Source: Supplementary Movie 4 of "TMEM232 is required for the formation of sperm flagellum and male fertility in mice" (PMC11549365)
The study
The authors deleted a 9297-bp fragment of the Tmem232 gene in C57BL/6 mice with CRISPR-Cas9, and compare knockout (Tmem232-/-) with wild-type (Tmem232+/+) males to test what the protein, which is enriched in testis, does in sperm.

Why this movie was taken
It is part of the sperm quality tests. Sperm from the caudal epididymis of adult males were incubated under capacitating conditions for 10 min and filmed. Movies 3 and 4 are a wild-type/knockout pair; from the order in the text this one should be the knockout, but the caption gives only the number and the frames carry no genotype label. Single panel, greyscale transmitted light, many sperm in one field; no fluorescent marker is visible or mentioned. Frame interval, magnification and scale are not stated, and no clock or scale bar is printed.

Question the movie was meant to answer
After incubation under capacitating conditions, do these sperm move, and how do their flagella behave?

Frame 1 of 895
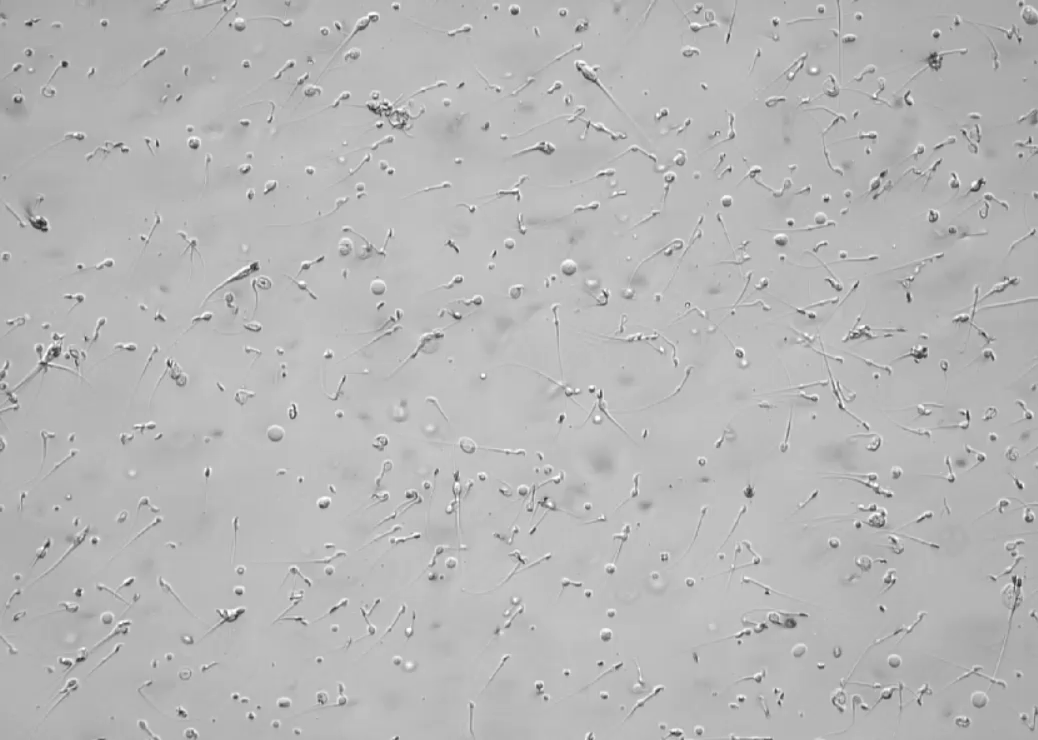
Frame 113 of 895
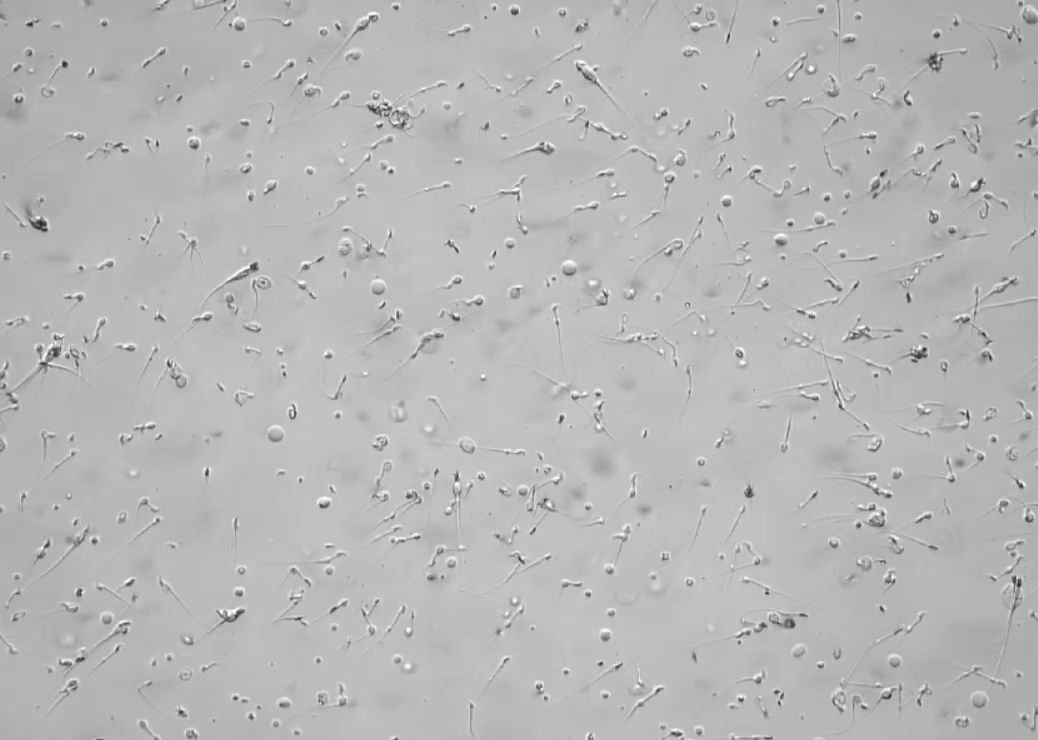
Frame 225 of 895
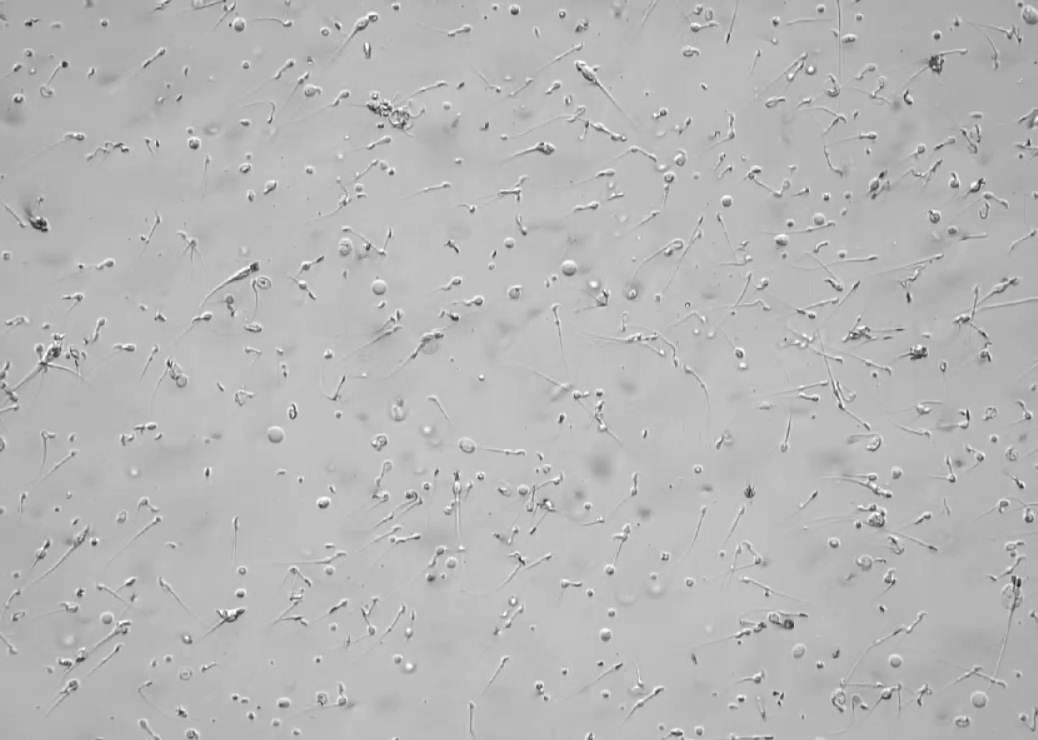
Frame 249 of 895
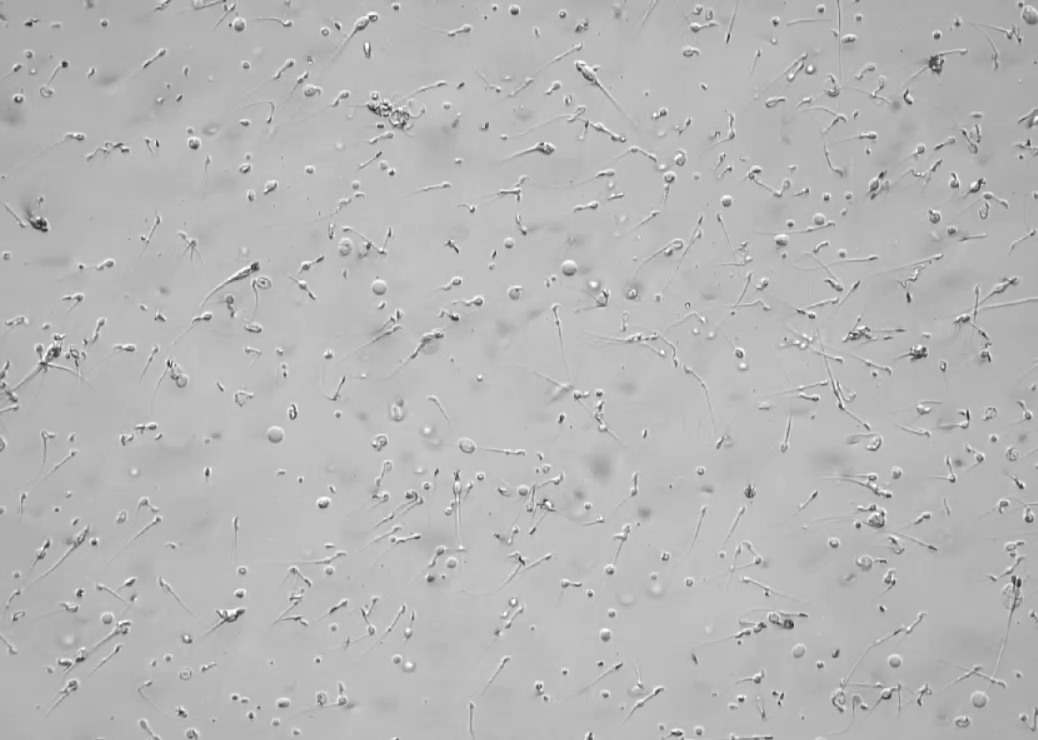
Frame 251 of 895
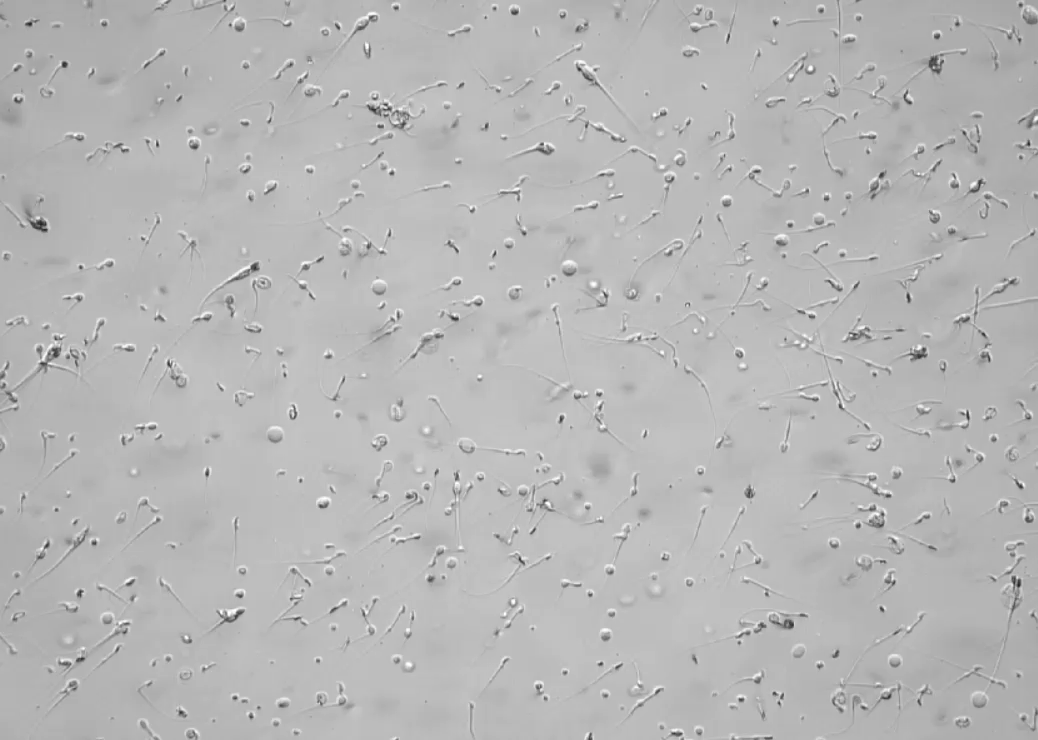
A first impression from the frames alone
Repeated wedge-shaped multi-sperm bodies: broad blunt end tapering into a long tail. At least two bodies share the same form: a thick blunt front, wider than a normal head and midpiece, narrowing into a long tapering shaft. Both keep that form throughout. Random agglutination should give irregular clumps, like the dense granular clump also present. A repeated wedge form favours (inference) several flagella held in parallel by common cytoplasm or membrane, as from failed individualization of spermatids.

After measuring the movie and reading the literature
Mutant sperm stuck together in tapered bundles
Some sperm samples from mice lacking Tmem232 contain thick tapered bodies, at least three of which show two or more head-like tips, resembling the sperm bundles that another laboratory had already described in a mouse lacking the same gene.

First, what could not be tested: no file here shows membranes, nuclei or axonemes, so shared cytoplasm and failed individualization remain inference. An automatic width-and-length count came out against a genotype difference (25/410, 12/277, 18/325 and 1/143 objects in Movies 4, 2, 1 and 3), because wild-type crossings pass it.

The wedges themselves are real. In Movie 4 the left and top bodies are in focus, thick at one end and drawn out into a shaft, and the thick part keeps its form from frame 1 to 895. Five more resemble them, seven in all. Three of the seven show two or more head-like tips; in the other four, including both named bodies, several sperm are only inferred. The fronts measure mostly 10-20 px, against 8-10 px at single heads and 4.5-8 px by 15 px behind. But the measurement is noisy, and the top body's shaft, 5-7 px, is no thicker than one midpiece.

Read by eye and unblinded, 7 of 25 wide, long objects are wedge-like in Movie 4, 4 of 12 in Movie 2 (2 clear), and 0 of 18 in wild-type Movie 1, where crossings and splayed stars prevail. One dark blunt body in Movie 1 was left unresolved, Movie 3 is too defocused to judge, and my enlarged wild-type crops in a check missed their targets. Absence in wild type is therefore likely, not shown. Motion supports the genotype pairing: 4-8% of structured pixels change in Movies 2 and 4, 62-82% in Movies 1 and 3.

The likeliest reading, about 60%, is sperm still joined by leftover cytoplasm. A single sperm with a large cytoplasmic remnant or folded midpiece fits up to four of the seven. Sticking side by side after release is not excluded.

The source paper uses the movies only for immobility. The figures opened (2-7, S3) show single sperm; Fig. 5C shows close but separately outlined knockout flagella.

The phenomenon is already in print for this gene. An independent knockout, PMC10296807, reports 11.97% of sperm in bundles, retained midpiece cytoplasm, several flagella in one cell membrane by TEM, and no bundles in wild type. I could not see its figures, so likeness of shape is untested. What remains new is small: similar bodies, unremarked, in live sperm of a second line. Counting nuclei and axonemes per body in testis and caput would tell unseparated sister spermatids from sperm joined later.

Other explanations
(1) Single sperm with a large retained cytoplasmic mass or folded (hairpin) midpiece: possible for any of the 4 of 7 bodies without a visible second head, likeliest for (360,25); fits the published midpiece vesicles and 41.43% hairpins and the single-width shaft of the top body; does not explain the 3 of 7 with two or more tips. About 25% as the account of most bodies. (2) Parallel sticking of immobile sperm after release: wild-type Movie 1 agglutinates are mostly crossings and stars with splayed tails, but those sperm swim, so they do not tell how immobile sperm would stick; a splayed group also lies in Movie 4. About 12%. (3) Debris, epithelial cell or imaging artefact: against it are sharp focus, persistence and recurrence in Movie 2. About 3%.

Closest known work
PMC10296807 (Cells 2023; opened, passages read; its figures were not viewable): independent CRISPR Tmem232 knockout; 11.97% of sperm in bundles (DIC, n=3), bundles by SEM, multiple flagella wrapped in one cell membrane by TEM, none in wild type, put down to failed cytoplasm removal. Same: gene, cauda sperm, bundles, and nearly the first reader's interpretation. Different: a separate knockout line, live unfixed sperm; I could not compare the shapes of its bundles with these. What is left as new: only that similar bodies appear, unremarked, in the movies of a second line. PMC10242716 (TSKS) and PMC6066314 (LRRC8A): not opened, abstract openings only, general neighbours on late spermatid defects.

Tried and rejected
A first detector gave no output. A simpler one (width at least 13 px, length at least 35 px; first frame) found 25 of 410 objects in Movie 4, 12 of 277 in Movie 2, 18 of 325 in Movie 1 and 1 of 143 in Movie 3: 6.1%, 4.3%, 5.5% and 0.7%. So the automatic count does not separate the genotypes; wild-type crossings pass it. Only unblinded reading of the galleries does: 7 of 25, 4 of 12 (2 clear) and 0 of 18; Movie 3's single object was not displayed. No statistic is claimed. A check crops of Movies 1 and 3 were off target and are discarded as negatives. Frozen video was rejected: no identical consecutive kept frames in 100 pairs of Movie 4 (1 in Movie 3).

